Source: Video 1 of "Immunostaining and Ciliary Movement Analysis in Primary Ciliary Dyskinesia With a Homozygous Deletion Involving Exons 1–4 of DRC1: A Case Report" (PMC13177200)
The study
The authors examine a 29-year-old man with chronic productive cough and sinusitis since childhood, using genetic testing, electron microscopy, immunofluorescence and high-speed video of cilia. He carries a homozygous deletion of exons 1–4 of DRC1, which encodes a central subunit of the nexin-dynein regulatory complex, an axonemal structure that regulates ciliary motility.

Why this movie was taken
Airway epithelium from an endobronchial forceps biopsy was cultured at an air-liquid interface, so that ciliary motion could be judged without secondary damage from inflammation or infection. This movie shows the patient's cultured ciliated cells from the top view, in a single panel; companion videos show the side view and normal controls. No fluorescent marker is described for the video, and colours in the image do not report any label. Frame rate, playback speed and scale are not stated; no clock or scale bar is visible in the supplied frames. The file has 480 frames.

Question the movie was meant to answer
How, if at all, do the cilia of these cultured patient cells move when seen from above?

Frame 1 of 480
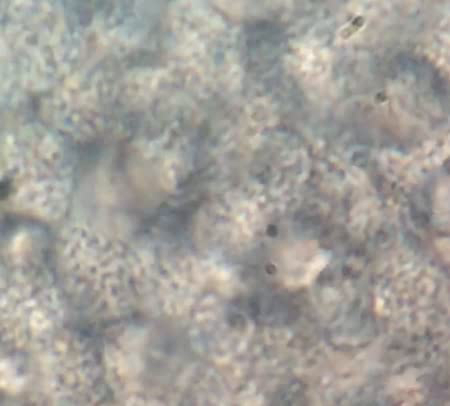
The patient's airway epithelium has regrown in culture into a sheet that carries cilia, and we look down on its apical surface. Several cells show densely stippled tops, which fits many cilia seen nearly end-on. Beside one smooth, domed cell a darker, finely streaked tuft is probably cilia leaning sideways. The smoother bulging surfaces between the stippled ones may be non-ciliated or secretory cells, although cells lying out of focus could look similar, as nothing is labelled.

In a healthy airway cilium, dynein arms make neighbouring microtubule doublets slide, and the nexin-dynein regulatory complex links those doublets and regulates the dyneins so that sliding becomes a wide, ordered bend. Thousands of cilia sweeping in a shared direction then propel mucus. DRC1 is a core subunit of that complex. In other DRC1-deficient patients, cilia are still built and often still beat, but with reduced bending or poor coordination.

The movie therefore tests whether these cilia move, how far they swing, and whether neighbours agree in direction, in cells regrown away from the infected airway. This frame shows that surfaces consistent with ciliation have formed despite the deletion, but a single instant cannot tell beating cilia from still ones.

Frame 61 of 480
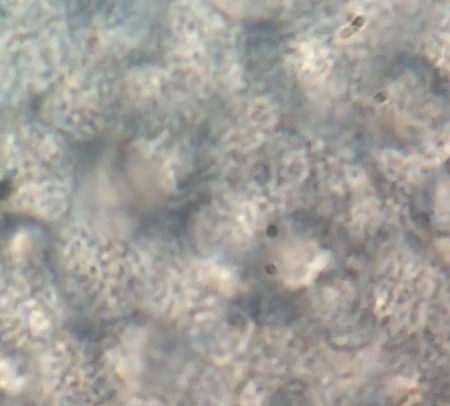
The patient's cilia are beating, each ciliated territory at its own steady rate. The stippled tops of several cells repeat their pattern rhythmically, about every 5.7 frames in the fastest and 9.3 in the slowest, while the smooth domed cell shows no such rhythm. Image noise or a shaking stage would not give different cells different rates, so this argues firmly against uniformly immotile cilia. Dyneins in these axonemes can therefore probably still slide doublets in an oscillating way without normal DRC1.

The dots within a beating top swing by roughly their own width or less, which fits a loss that mainly spoils the reach of the bend, though a view from above foreshortens the stroke.

The tuft beside the domed cell keeps its lean and hardly moves, so if it is ciliary its cilia are stiff, still or matted. No stippled pattern travels across neighbouring cells. The dark granules stay in place too, but they may simply be stuck. Playback rate is unknown, so the beats cannot be turned into hertz.

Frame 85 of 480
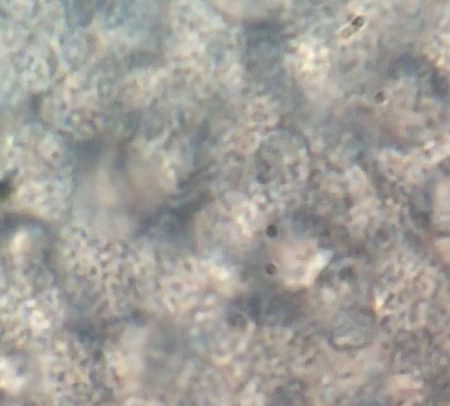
The patient's epithelium now shows two kinds of motion, rhythmic beating in many stippled cells and irregular stirring elsewhere. The stippled tops keep repeating within a few frames. Within one rounded, thin-edged patch near the centre of the sheet, by contrast, dots and short bright lines rearrange from frame to frame with no clear beat, and its inner flank sharpens and fades without the patch moving away. Cilia there may lack a common rhythm, or they may be jostling a loose cell or mucus blob; the patch alone cannot say which.

The tuft beside the domed cell keeps both its lean and its strands almost unchanged from one frame to the next. Its cilia, if that is what they are, shift by far less than their length. The dark granule among the streaks only quivers around one spot, as if tethered.

Working dyneins with poorly shaped, short bends would fit this mixture. Neighbouring frames follow the stippled dots through whole beats, so their small swing is not an accident of catching similar phases, although depth is still hidden.

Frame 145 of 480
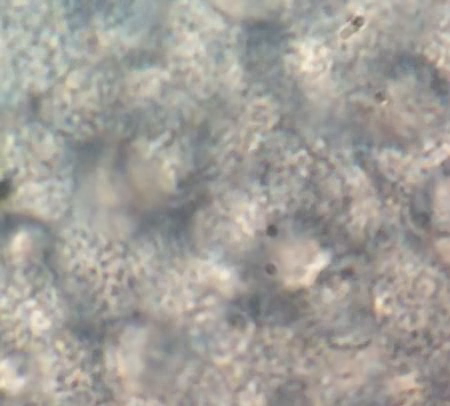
The patient's cells go on beating without locking to one another. One stippled territory at the edge of the sheet, beyond the domed cell, takes about nine frames per beat and the one adjoining it about six and a half, while the cells beyond the pale, smooth one take about seven and a half. Cilia at different rates slide continually in and out of phase, so they cannot hold a lasting shared wave across these borders. Different rates in fixed territories also rule out stage vibration or a whole-field focus shift as the source of the rhythm.

The small dark granule among the streaks moves differently. It wavers slowly and irregularly over tens of frames and returns to the same spot, so it is not simply following a neighbour's beat; it may be tethered in soft material that irregular cilia push.

The smooth domed cell and the tuft barely change. Residual dynein-driven bending without normal DRC1 could explain the beating, but differences in ciliation, orientation or focal depth could also make motion uneven.

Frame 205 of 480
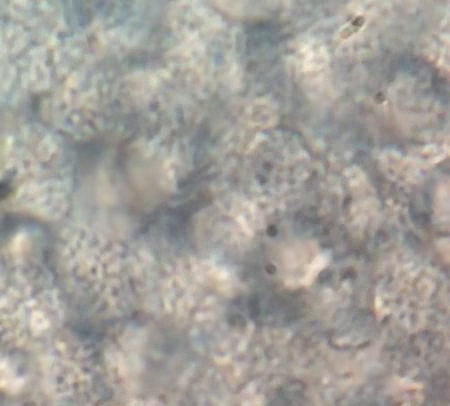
The patient's cilia keep beating in place, and several features beyond the pale smooth cell now prove to belong to one rhythm. The rounded outline there, the two dark bodies beside the pale cell and the stipple between them all repeat about every seven and a half frames. The outline's fading and returning is therefore one rapid cycle after another, probably driven by the same cilia or by cilia coupled through shared soft material. The central patch still changes irregularly, with its upper edge fixed and its interior dots rearranging.

The motion is also reversible. Fluid at cilium scale has almost no inertia, so a stroke that retraces its own path moves almost nothing. Healthy cilia avoid this with different power and recovery strokes. Cilia lacking normal DRC1 may bend too symmetrically or too little to do so, but a top view cannot resolve the stroke, and tethering could equally hold the outline and granule in place.

The tuft stays leaning and nearly still.

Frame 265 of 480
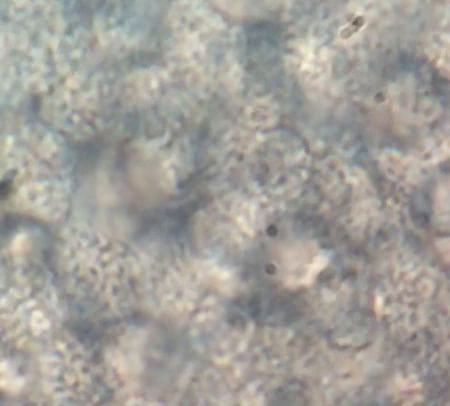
The patient's cilia visibly rock solid material without carrying it. The darker of two bodies on the far side of the pale smooth cell swings sideways and back about once every seven and a half frames, by roughly a third of its width, and returns to the same place each time. The two granules on the near side of that cell stay fixed. The body's swing matches the beat of the stipple around it, so the cilia there probably push it directly or through mucus. A load that goes back as far as it came fits a stroke with little net push, though a tether would give the same result.

The granule among the streaks wavers slowly around its usual spot, the tuft stays still, and the central patch keeps its upper edge while its interior rearranges.

Because these cells regrew away from the infected airway, the defect is probably intrinsic to the axoneme. In this study's top-view control culture, long cilia sweep across nearly the whole surface, which makes the patient's small, patchy motion stand out.

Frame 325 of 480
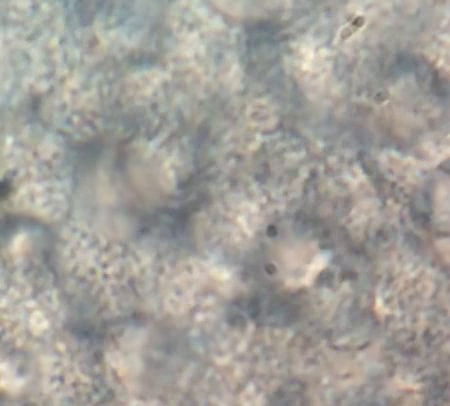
The patient's cells keep beating at their separate rates, from about five and a half to nine frames per beat, while the central patch suggests that soft material there is being deformed. Its flank is first pinched and kinked, with a dark edge running outward, then rounds into a smooth arc within about ten frames, and has largely broken up by the current frame, all at the same site. A change of shape is harder to explain by focus alone than simple fading. It has no regular beat, unlike the stippled cells, so it fits a soft edge, perhaps mucus or a loose cell, pushed unevenly by cilia that do not share one rhythm, although cilia briefly lining up could mimic an edge.

The granule among the streaks wavers by less than its own width and gains no net distance, while the tuft keeps its lean. Dyneins therefore probably still generate oscillating force without normal DRC1, with no sign that it adds up to a directed sweep. Stroke shape remains hidden from above.

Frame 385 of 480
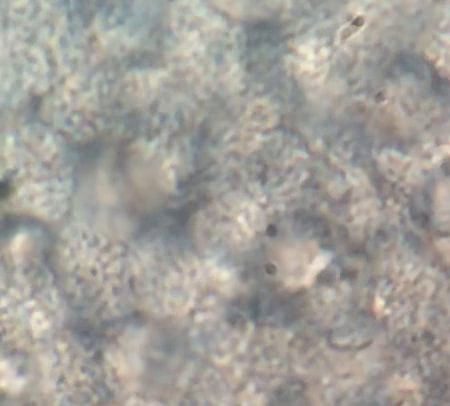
The patient's ciliated surface keeps cycling in place, and the rounded outline beyond the pale smooth cell is one of its clearest rhythmic parts. Its lower edge alternates between a curved and a flatter form about every seven frames, in time with the dark bodies near it, without leaving its site. Cilia rocking an attached mucus blob, a loose cell or the edge of their own cell could do this. The steadiness of the cycle makes slow tilting or focus drift unlikely.

Around the granule among the streaks, the surface changes in another way, slowly and without a clear beat, and the granule changes contrast but stays put. Cilia there may be beating irregularly, or mucus may be damping and mixing their push.

The tuft keeps its lean and shows no dependable motion of its own. Residual dynein-driven bending with poor reach, at rates that differ between cells, remains a plausible explanation; stuck material could also hide a weak flow.

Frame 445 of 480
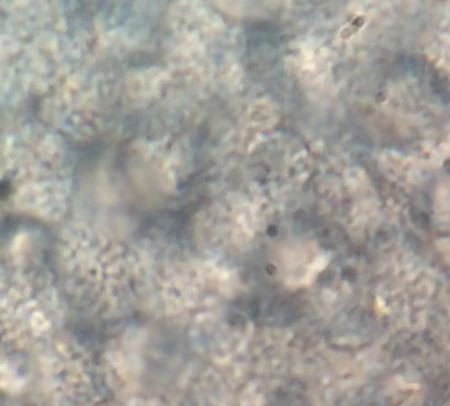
The patient's cilia are still beating at this late point, at nearly the rates they had at the start, so nothing suggests that they are tiring or being recruited into step. The slow stippled territory still takes about nine frames per beat, a fast one just under six, and the dark bodies beyond the pale smooth cell about seven.

The central patch looks held along one side while the rest is disturbed. A dark arc along its upper edge stays in nearly the same position throughout, whereas the opposite flank briefly closes into a rounded rim, breaks up, and gives way to short bright lines that rearrange inside. That fits a fixed border, perhaps a cell margin or attached mucus, beside a surface stirred irregularly by cilia. It also means the patch's failure to travel is weak evidence against flow, since it may be anchored.

The granule among the streaks wavers without net progress, and the tuft keeps its lean. Dynein-driven beating without an effective shared sweep remains the likeliest reading for cilia lacking normal DRC1.

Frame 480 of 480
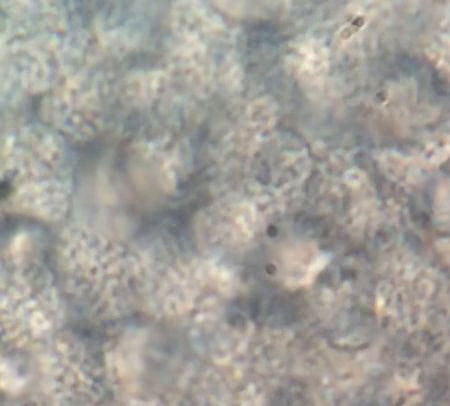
The patient's epithelium ends the movie as it began, with each ciliated territory beating at its own rate and no visible net transport. The central patch's flank shows a pale rim with a dark line outside it, which bulges, straightens and then curves again inward while the dark upper edge stays anchored and ends in a kink. Pale and dark lines lie side by side, as at one refracting edge, so the sequence looks more like a soft border bending in place than one edge switching through focus. Irregular cilia beneath or beside it could supply the push.

Pale streaks beside the granule rearrange while it gains no distance, and the tuft keeps its lean. Overall, cilia lacking normal DRC1 are motile here but with short reach and no rhythm common to the sheet. This fits dyneins that still generate force without proper nexin-dynein regulation, and argues against complete immotility. The top view alone cannot establish stroke shape, nor prove that clearance fails, because the visible objects may be anchored.

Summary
Healthy airway cilia move mucus when dyneins slide microtubule doublets and the nexin-dynein regulatory complex helps shape that sliding into ordered bends. Here the patient's epithelium, regrown in culture without normal DRC1, carries many beating cilia from frame 1 to frame 480. Separate ciliated territories repeat their pattern every 5.5 to 9 frames or so, each at a rate that stays nearly constant. Adjoining cells often differ, for example about 9 and 6.5 frames per beat, so they cannot stay in step. The stroke seen from above is short: stippled dots swing by about their own width or less. A dark body beyond the pale smooth cell rocks once per 7.4 frames and always returns. Other places behave differently. The central patch and the streaks around one granule change irregularly and slowly, and the tuft beside the domed cell hardly moves. No object is carried across the sheet. Dyneins probably still produce force that does not add up to an effective sweep, although anchoring could hide a weak flow. Capture and playback rates are unknown, so beats are counted in frames only.

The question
The movie answers that the patient's cilia move: they beat rhythmically, in small strokes, in patches with different rates and without visible transport. Fixed granules and a still domed cell beside rhythmic neighbours rule out stage vibration or focus change as the source, and complete immotility is excluded. In the top-view control from the same study, long cilia sweep over practically the whole surface; brightness fluctuates about three times as much relative to contrast, with a weaker rhythm of roughly 26 frames that is similar over most of the field. In the side views, the patient's strands hold nearly the same angle while control strands swing widely and reverse about every 14 frames. Reduced amplitude is therefore the best-supported difference, and agrees with other DRC1 patients, whose beat was reported as normal in frequency but small (PMC9298917) or as slower and partly stiff (PMC10224902). Whether this patient's beat is fast or slow cannot be said, because frame rates are not given and the two controls differ from each other. One patient field and one control field cannot show that loss of DRC1 alone causes the pattern, nor can the top view give the stroke's full shape.

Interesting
1. Adjoining cells beat at different rates for the whole movie. Weak fluid coupling between short strokes could leave each cell at its own pace, whereas longer strokes might pull neighbours together. I am confident of the different rates, unsure of the cause. Thickening the medium, or comparing cells of known stroke length in patient and control cultures, would test this.

2. Some places have a clear beat, whereas the central patch and the streaked surface change irregularly and the tuft is nearly still. Cilia may differ in maturity or stiffness, or be loaded by mucus; in another DRC1 patient, stiff, immotile, small-stroke and normal cells occurred together (PMC10224902). Confidence in the contrast is high, in the cause low. Gentle washing, then staining the same field for cilia, mucins and axonemal proteins, would separate these.

3. The pale smooth cell's far edge, two dark bodies and the rounded outline share one 7.4-frame rhythm over an area larger than the other territories. One large ciliated cell, or several joined by mucus, could do this; confidence is moderate for the shared rhythm and low for the reason. Membrane staining would show the cell borders, and free beads would test for flow independently of tethered objects.

